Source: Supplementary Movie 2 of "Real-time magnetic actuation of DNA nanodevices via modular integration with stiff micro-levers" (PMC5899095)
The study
The authors build nanoscale devices from folded DNA (DNA origami), couple them to long, stiff DNA lever arms carrying magnetic beads, and test how they behave in externally applied magnetic fields. This is a cell-free system; no cells or organisms are filmed.

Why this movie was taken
It belongs to the tests of the lever arm alone, before it is joined to other devices. The lever is a chain of DNA "nano-bricks" (each about 40 nm long, 56 DNA helices) labelled with Alexa 488, displayed in cyan. One end is tethered to the coverslip by biotin-streptavidin; the other is attached to a 1 µm superparamagnetic bead, for which no fluorescent label is described. A 40 Oe in-plane magnetic field is rotated at 1, 2 and 3 Hz. Imaging is TIRF, which lights only a thin layer next to the glass, so brightness can also depend on height. Single panel; scale bar 1 µm. No clock is visible in the frames seen; the frame interval and the timing of each field frequency in the file are not stated.

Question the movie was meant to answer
How, if at all, do the lever's orientation, position and appearance change under the rotating field, and does this differ with field frequency?

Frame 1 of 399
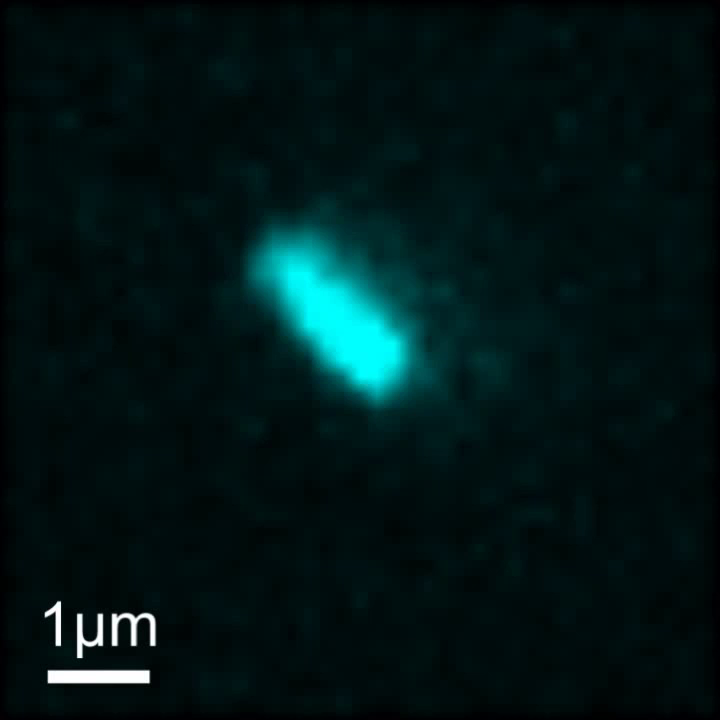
The system is a single stiff DNA lever held between a fixed anchor and a magnetic handle. Each nano-brick packs 56 DNA helices side by side, and in general such bundles resist bending far better than one duplex; levers of this kind have a reported persistence length above 20 µm (PMC9494703), so the chain should turn as a rod. Biotin-streptavidin holds one end to the coverslip and should act as the pivot. The other end carries the superparamagnetic bead, which the Alexa 488 signal does not report. A rotating in-plane field should turn the bead's magnetisation, and the weak anisotropy such beads carry (PMC12895231) would let the field exert torque on the bead and swing the lever against water drag and surface sticking. Stepping from 1 to 3 Hz tests whether the arm keeps pace as drag rises with speed.

In this frame the lever lies extended close to the glass as one straight, unbent rod. It looks about 1.9 µm long, but also about 0.7 µm wide, whereas a brick is only tens of nanometres thick. Removing that blur leaves a chain of probably 1.1 to 1.3 µm, or roughly 30 bricks. One end is bright and the opposite end tapers and dims. The dim end may be lifted out of the thin TIRF layer by the bead, making the bright end the probable tether, but uneven labelling or motion during exposure could look the same. A single frame cannot show whether the lever is already turning.

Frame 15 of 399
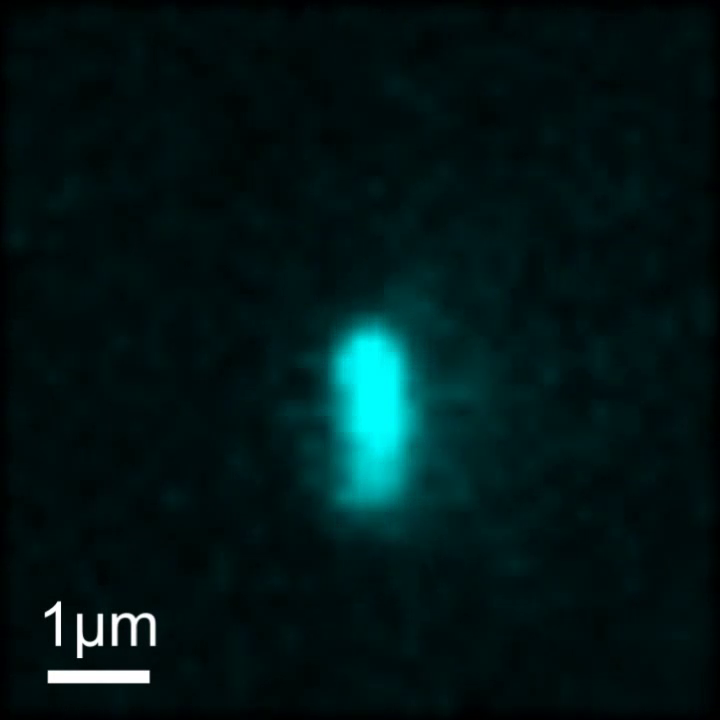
The lever is now being turned by its bead about a fixed anchor. Its bright end stays within a fraction of a micrometre of one spot while the dimmer end sweeps counterclockwise through about 140°, which supports the earlier guess that the bright end is the biotin-streptavidin tether. The first four frames hold one identical image, noise included, so they say nothing about a lever at rest. After that the arm advances 18 to 30° between distinct images, each shown for about two frames, with no stall or backward swing. Such one-way, steady turning fits a bead following the rotating field, with magnetic torque balancing water drag, and argues against thermal swivelling.

The brick chain stays straight and constant in length, so it transmits the torque as a rod. The outer end brightens and dims as it swings, probably from changes in height within the TIRF layer, though motion blur may contribute. With no known frame interval, the drive frequency remains unknown.

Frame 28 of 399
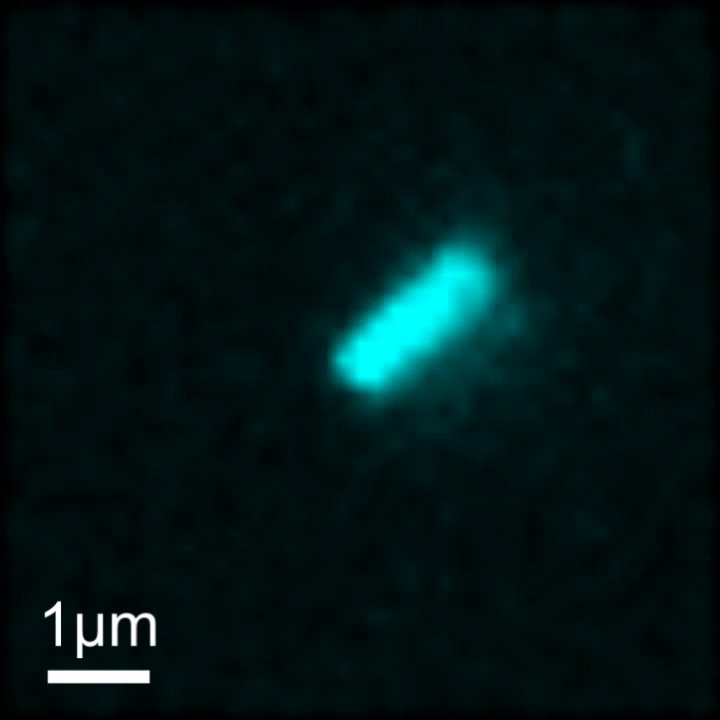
The bead keeps driving the lever round its tether in the same direction. The arm swings about 130° counterclockwise, bringing the total to three quarters of a turn, in steps of 20 to 25° between distinct images. This matches the earlier pace and shows no slip or reversal, so magnetic torque still outpaces drag and surface sticking. The brief hold at the start is a repeated image, not a stall.

The visible tethered end shifts by about 0.7 µm, always opposite to the arm's direction. It runs along a circle of just under 0.4 µm radius, close to the half-width of the blurred rod, so the true pivot probably sits at or very near the real end of the brick chain. The chain stays straight and nearly constant in length.

The outer end is faint at first, then bright, frayed partway through, and as bright as the tether at the end. Uneven labelling alone cannot explain this; the end probably changes height in the TIRF layer, with motion blur contributing to the fraying.

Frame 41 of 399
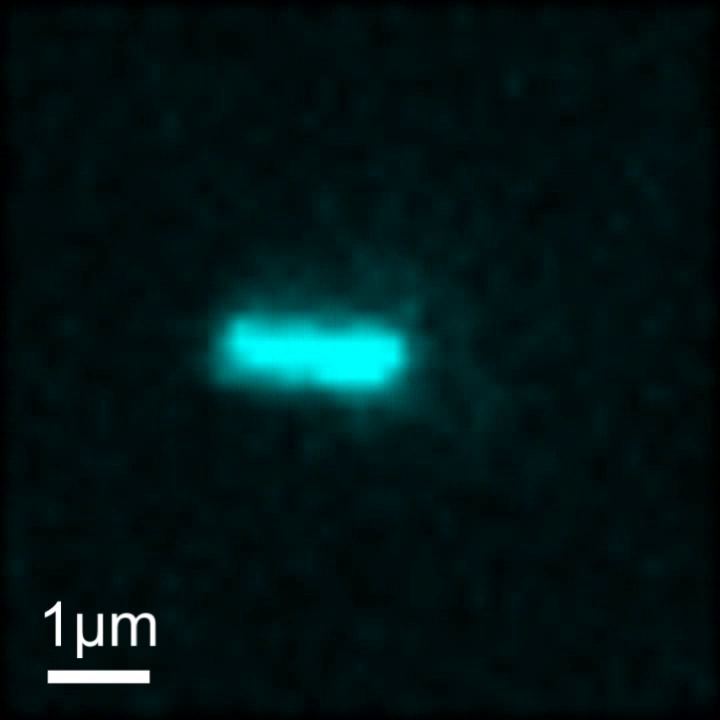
The lever has now completed its first full turn, and the bead keeps driving it the same way. The arm sweeps about 135° counterclockwise, bringing the running total to roughly 400°, at 21 to 24° between distinct images. The pause early in the interval is a repeated image.

Passing a full turn without slowing suggests that the anchor either swivels or is too soft in twist to hold back the bead. One or very few biotin-streptavidin links, or flexible linkers beside them, would probably allow this; several well-spaced bonds should resist it.

The brick chain shows no clear bend, so drag along its length remains small compared with its stiffness. Its outer end broadens and dims late in the swing, near the direction in which it was faint one turn ago, then brightens again. The dimming is weaker than before, so direction may matter, but some other fluctuation in height or blur probably adds to it.

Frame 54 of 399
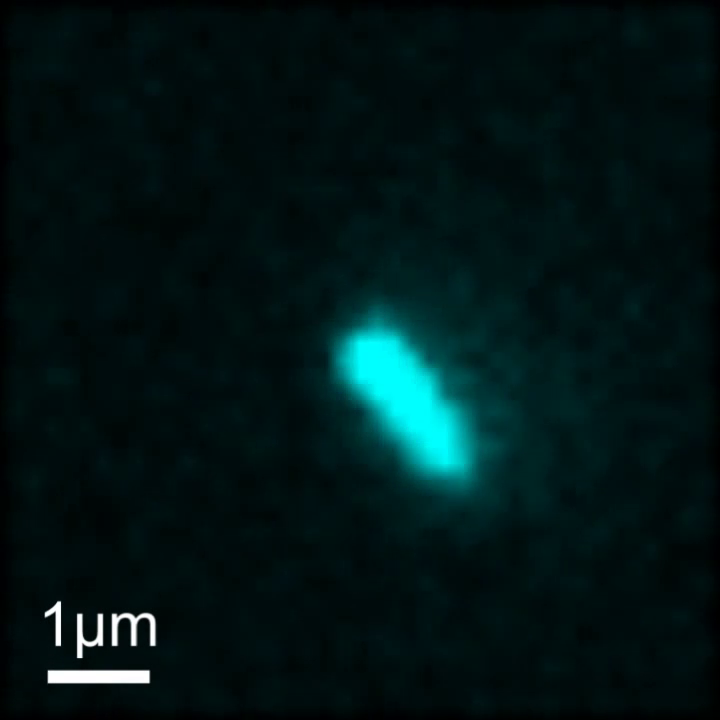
The bead carries the lever another 130° or so counterclockwise, for a running total near one and a half turns, with no sign of the anchor winding up enough to slow it. That is roughly 10° per frame overall, or about 35 frames per turn, so nothing yet marks a change in drive frequency. The hold partway through is a repeated image; the steps between distinct images stay between 17 and 25°, so the lever neither stalls nor jumps ahead to catch up.

The outer end dims and frays, trailing slightly behind the swing, then is bright again in this frame. By the running total, this is close to the direction where it was faint one turn ago, around frames 13 to 15. A slightly tilted field or uneven glass could lift the bead end here each turn, though two passes are thin evidence. The trailing tip may be motion blur or a slight lag; the brick chain otherwise stays straight.

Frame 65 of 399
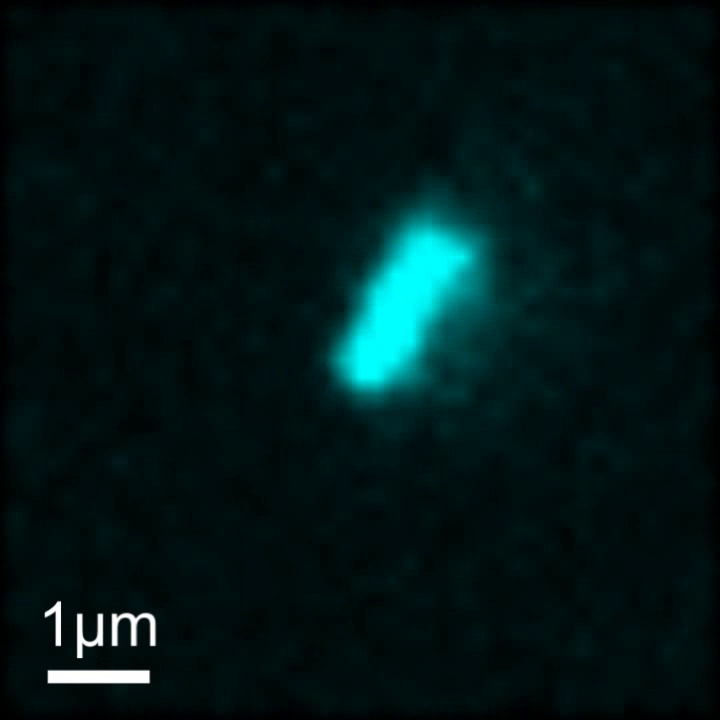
The bead takes the lever through another 110° counterclockwise, for a running total of about 1.8 turns. The arm again advances 20 to 24° between distinct images, and it took 37 frames to return slightly past its frame 28 direction. The turning rate has therefore hardly changed, and the anchor offers too little resistance to slow the bead. The near-identical images midway are repeats, with no missing motion to make up afterwards.

Around that point the lever looks like a wedge, narrow at the tether and broad at the outer end. Pivoting during the exposure would produce this, because the tip travels farthest. The outer end stays bright, broadening midway and sharpening again, much as it frayed and recovered in this arc one turn ago. Since the speed is nearly the same here as elsewhere, that tentatively favours a direction-dependent change in height or illumination over uneven speed or random fluctuation.

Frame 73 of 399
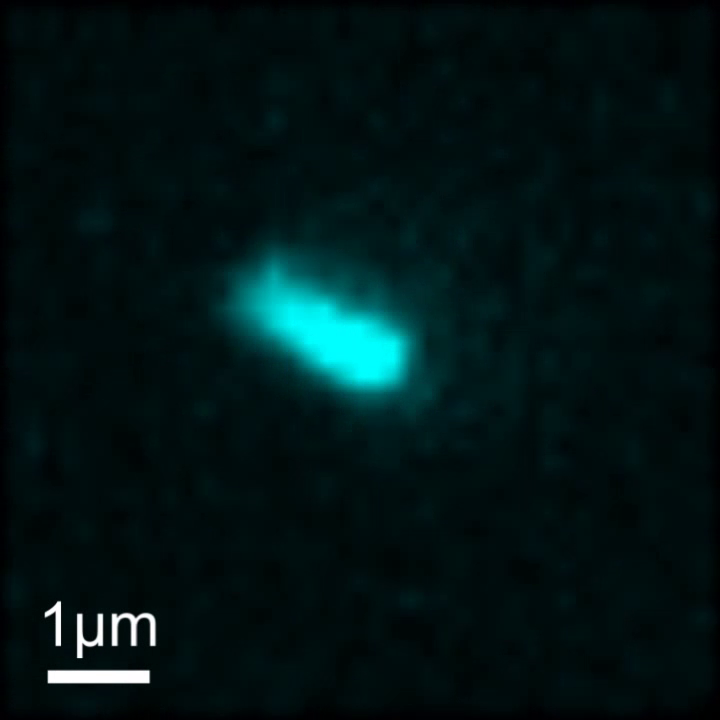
The bead has now carried the lever through its second full turn, and the anchor still does not slow it. The arm sweeps about 95° counterclockwise, for a running total of just over two turns at about 35 frames per turn. This interval therefore shows no change in drive frequency.

The motion comes in steps of 22 to 25° between distinct images, so a full circle takes about 16 images. Each image is stored two or three times, and the holds reflect that repetition, not the magnet or the tether.

Midway, the outer tip pinches and sits slightly ahead of the rest, then realigns. The bead may be pulling a small, elastic bend into the brick chain, but uneven tip motion during exposure could look the same. The tip ends dimmer and frayed while the tether stays bright, consistent with motion blur or slight lifting from the glass; it also dimmed in this direction in both earlier turns.

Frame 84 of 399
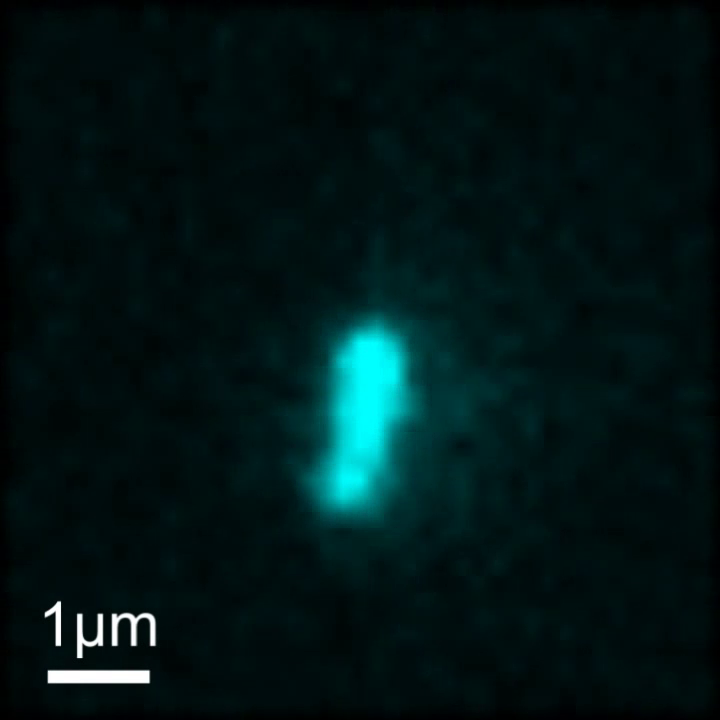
The bead has carried the lever another 108° or so counterclockwise, for a running total of about 2.35 turns. At roughly 10° per frame on average, the rate is unchanged, so there is still no sign of a new drive frequency or of the anchor resisting. The arm moves on in steps of 19 to 23° between distinct images, and the one longer hold is a repeated image.

Late in the swing, the outer quarter of the brick chain narrows and dims, then shows a brighter spot at its end, while the tethered part stays broad and bright. This tip now trails the rest, whereas it seemed to lead in the last interval. Drag on the bead could bend the chain back slightly, but a tip moving during exposure or rising out of the TIRF layer could look the same, so my elastic-pull guess is weakened.

The tip also dimmed or frayed near this direction in both earlier turns, which favours a direction-dependent cause, such as a tilted field or uneven glass, over random height changes.

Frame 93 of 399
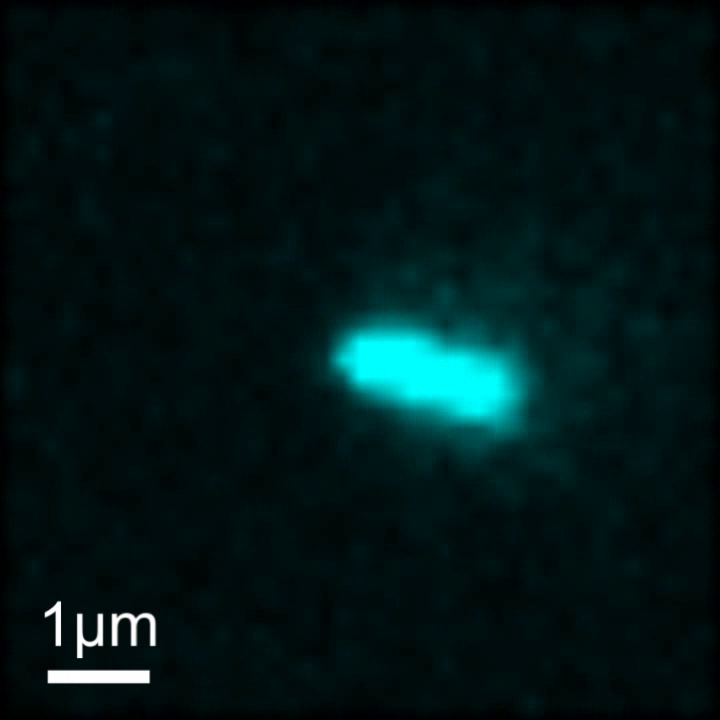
The bead carries the lever another 85° counterclockwise, for a running total of about 2.6 turns, and the anchor still does not slow it. The arm steps 17 to 24° between distinct images and holds only where an image is repeated. Such steps suggest that the bead stays locked to the field, with magnetic torque exceeding drag and sticking. If the recording interval stays constant and the lever keeps pace, doubling or tripling the drive frequency should enlarge these steps to roughly 45 to 67°, so no change has occurred yet.

The narrow, trailing tip is already aligned with the shaft by the next distinct image, though still tapered, and then becomes broad and bright. The brick chain therefore gained no lasting kink; a brief elastic bend would recover like this, but so would blur or a height change in the TIRF layer. The tip's recovery on leaving this arc again favours a direction-dependent cause.

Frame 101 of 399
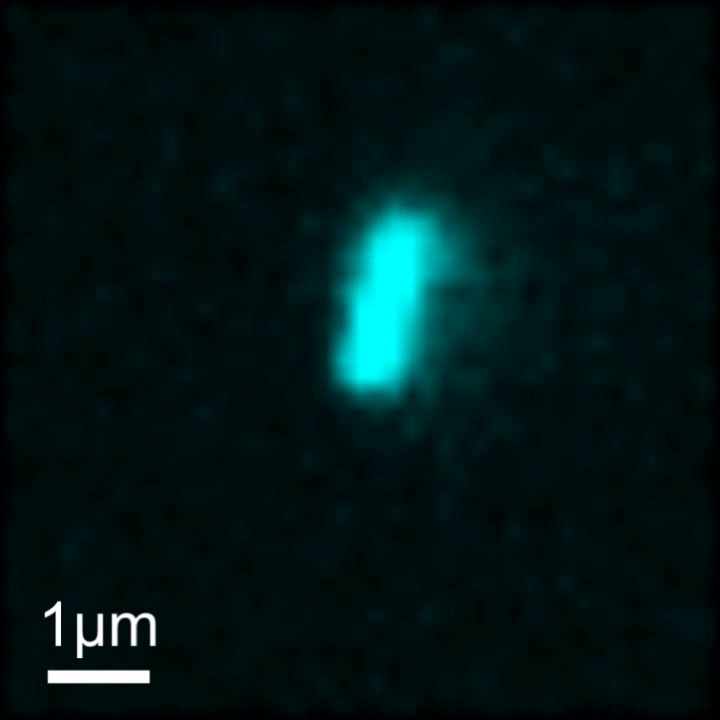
The bead drives the lever through about another 90° counterclockwise, for a running total near 2.8 turns, and the anchor still does not slow it. The third turn keeps the pace of about 35 frames per turn, so the drive frequency has not visibly changed. Steps between distinct images run from 21 to 27°, a spread small enough to be measurement error, and there is no stall or reversal to suggest slip.

The outer end broadens into a wedge early in the swing, then narrows while staying bright. A similar wedge appeared about one turn ago in this arc, which again favours a direction-dependent effect over random fluctuation. Faint signal lingers on the side the arm has just left, as expected if it pivots during each exposure. The brick chain remains straight and about 1.9 µm long including blur, so it still carries the torque as a rod.

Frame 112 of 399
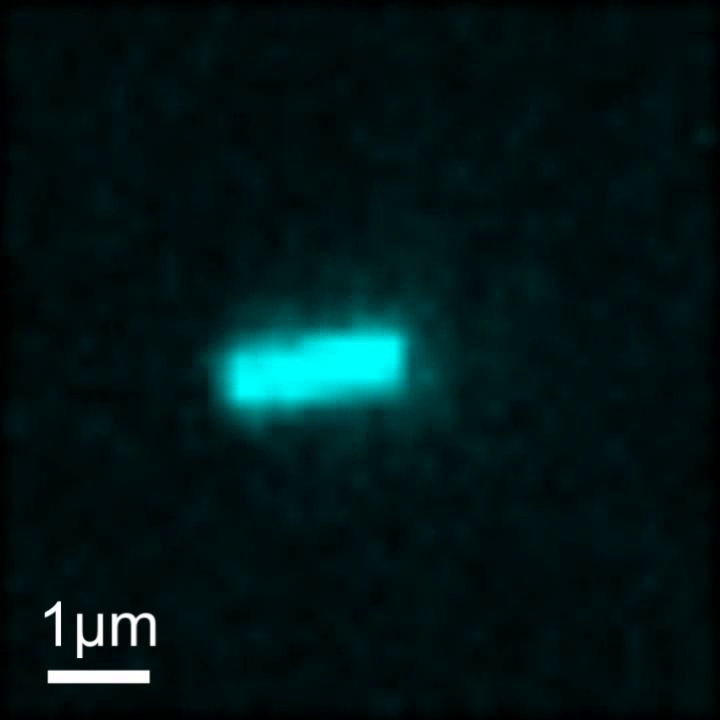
The bead takes the lever past a third full turn, another 114° or so counterclockwise, for a running total near 3.2 turns. The average stays near 10° per frame, so the drive frequency has not visibly changed. The arm advances 21 to 25° between distinct images, holding only where one is repeated.

Steady turning alone does not prove that the anchor swivels. If this is the 1 Hz drive and the bead's centre rides about 1.1 to 1.5 µm from the pivot, water drag on it implies a torque of roughly 100 pN·nm, and more close to the glass. A rotational stiffness near 80 pN·nm per radian has been quoted for such a bead and lever (PMC13579214). In other work, stretched DNA duplexes yield when overwound at about 35 pN·nm and when underwound at about 10 (PMC5449586), so a soft linker could wind up or give way without visibly slowing the arm.

The outer end narrows and dims just after the hold, then is broad and bright once it passes its starting direction. It also frayed nearby one turn ago, which keeps a direction-dependent height change in play. The brick chain itself stays straight.

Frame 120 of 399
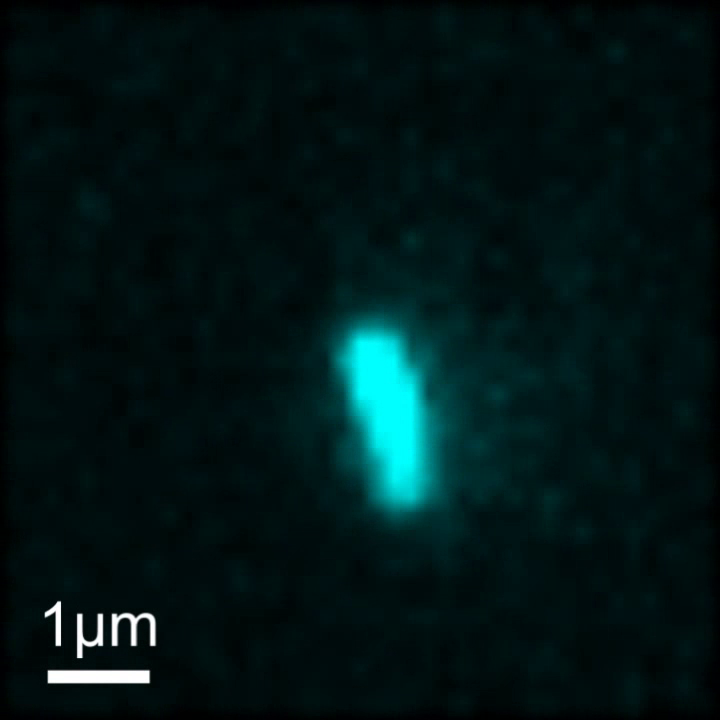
The bead swings the lever another 95° or so counterclockwise, for a running total of about 3.4 turns. Steps between distinct images stay near 20 to 28°. The drive frequency has therefore not visibly changed, and magnetic torque still carries the arm past drag and surface sticking.

Midway, the outer quarter of the brick chain dims and splits into a fork about 0.5 µm wide, with the fainter part on the side the arm has just left. One step carries the visible tip about 0.5 to 0.6 µm, so the fork is probably motion during exposure rather than frayed DNA. Yet neighbouring images with similar steps show a compact tip, so the bead end may also move unevenly or lift from the glass here.

The tip is bright and aligned again at the end, leaving no lasting bend. Over the turns so far, the outer arm has dimmed by about a third in the same two arcs each time and stayed bright across the opposite side, although the exact form varies. The arm does not slow there, so a height or illumination difference fits better than local sticking.

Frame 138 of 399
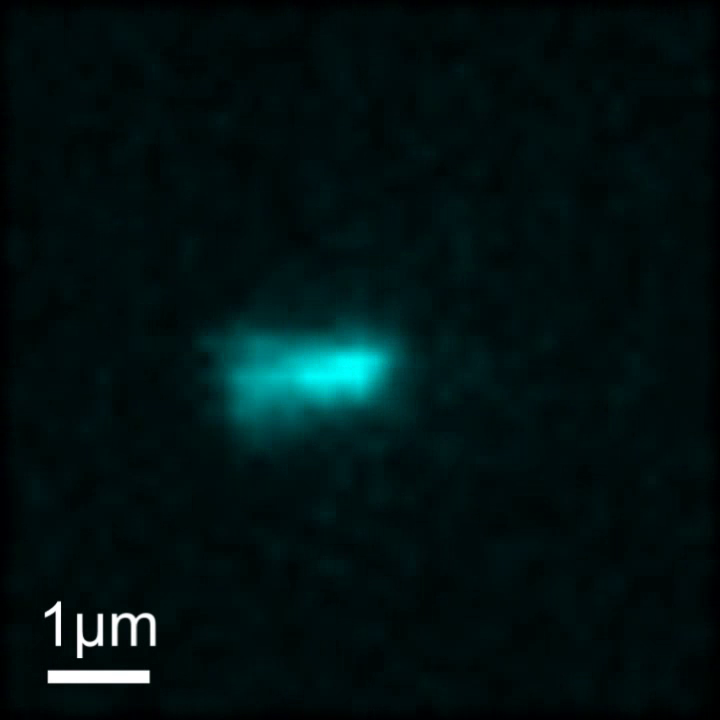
The drive steps up partway through, and the lever keeps pace. The arm advances 17 to 24° between distinct images up to frame 130; from frame 131 it averages about 45°. That is close to 17 frames per turn against 35 before, bringing the running total to about 4.1 turns. The doubling fits a change from 1 to 2 Hz if the recording interval is unchanged. Drag on the bead should double too, so magnetic torque still appears sufficient.

Once faster, the arm's outer part becomes a dim fan about 1 µm wide, with a narrower, brighter tether. Sweeping twice as far during each exposure explains the fan. It does not explain why the light summed over the whole arm also falls by nearly half from one image to the next, because blur spreads light without removing it. The fitted pivot shifts by just under 0.1 µm at the same moment. Together these suggest that a separate recording begins here, with bleaching in between, weaker illumination or another display setting; the arm tilting out of the TIRF layer is possible but would not move the anchor. The tether otherwise holds, so it has not detached.

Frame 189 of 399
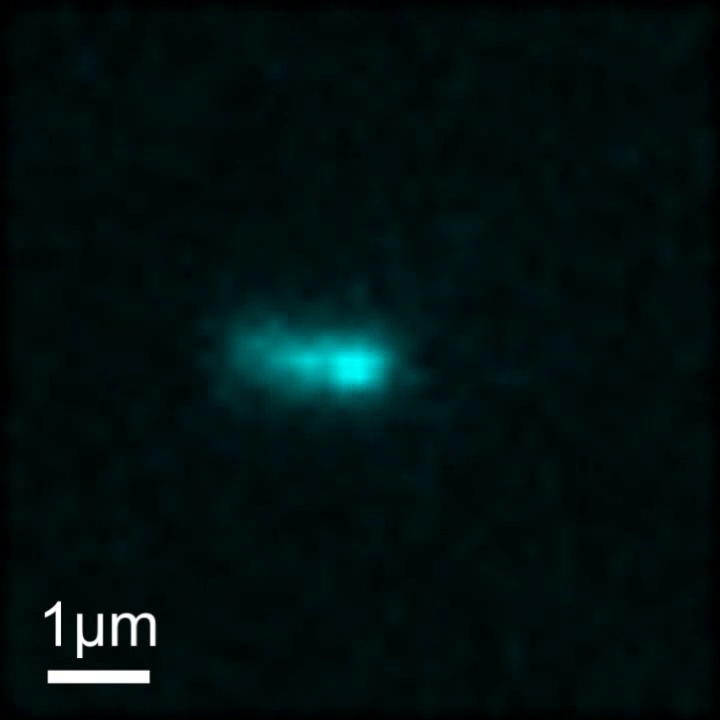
The lever keeps pace with the faster drive and turns steadily counterclockwise about its anchor. Successive distinct images differ by about 44°, ranging from 34 to 61°, always in the same direction. That makes three turns in 51 frames, or about 17 per turn, for a running total near 7.1. The step is twice the earlier 22°, which supports the inferred change from 1 to 2 Hz; 3 Hz should take about 12 frames per turn. No image lags as a stalled arm would, so magnetic torque outpaces the doubled drag throughout.

The outer half of the brick chain stays dim and broad in every direction, while the tethered half remains brighter. Its fan is about 45° wide, close to the angle swept between images, so motion during exposure, which moves the tip farthest, explains it better than a tilted field or a local obstacle. The tethered end moves by about half a micrometre between opposite directions, as a blurred tip circling a fixed pivot should, so the anchor holds. The arm's summed light stays steady, so bleaching is slow on this timescale.

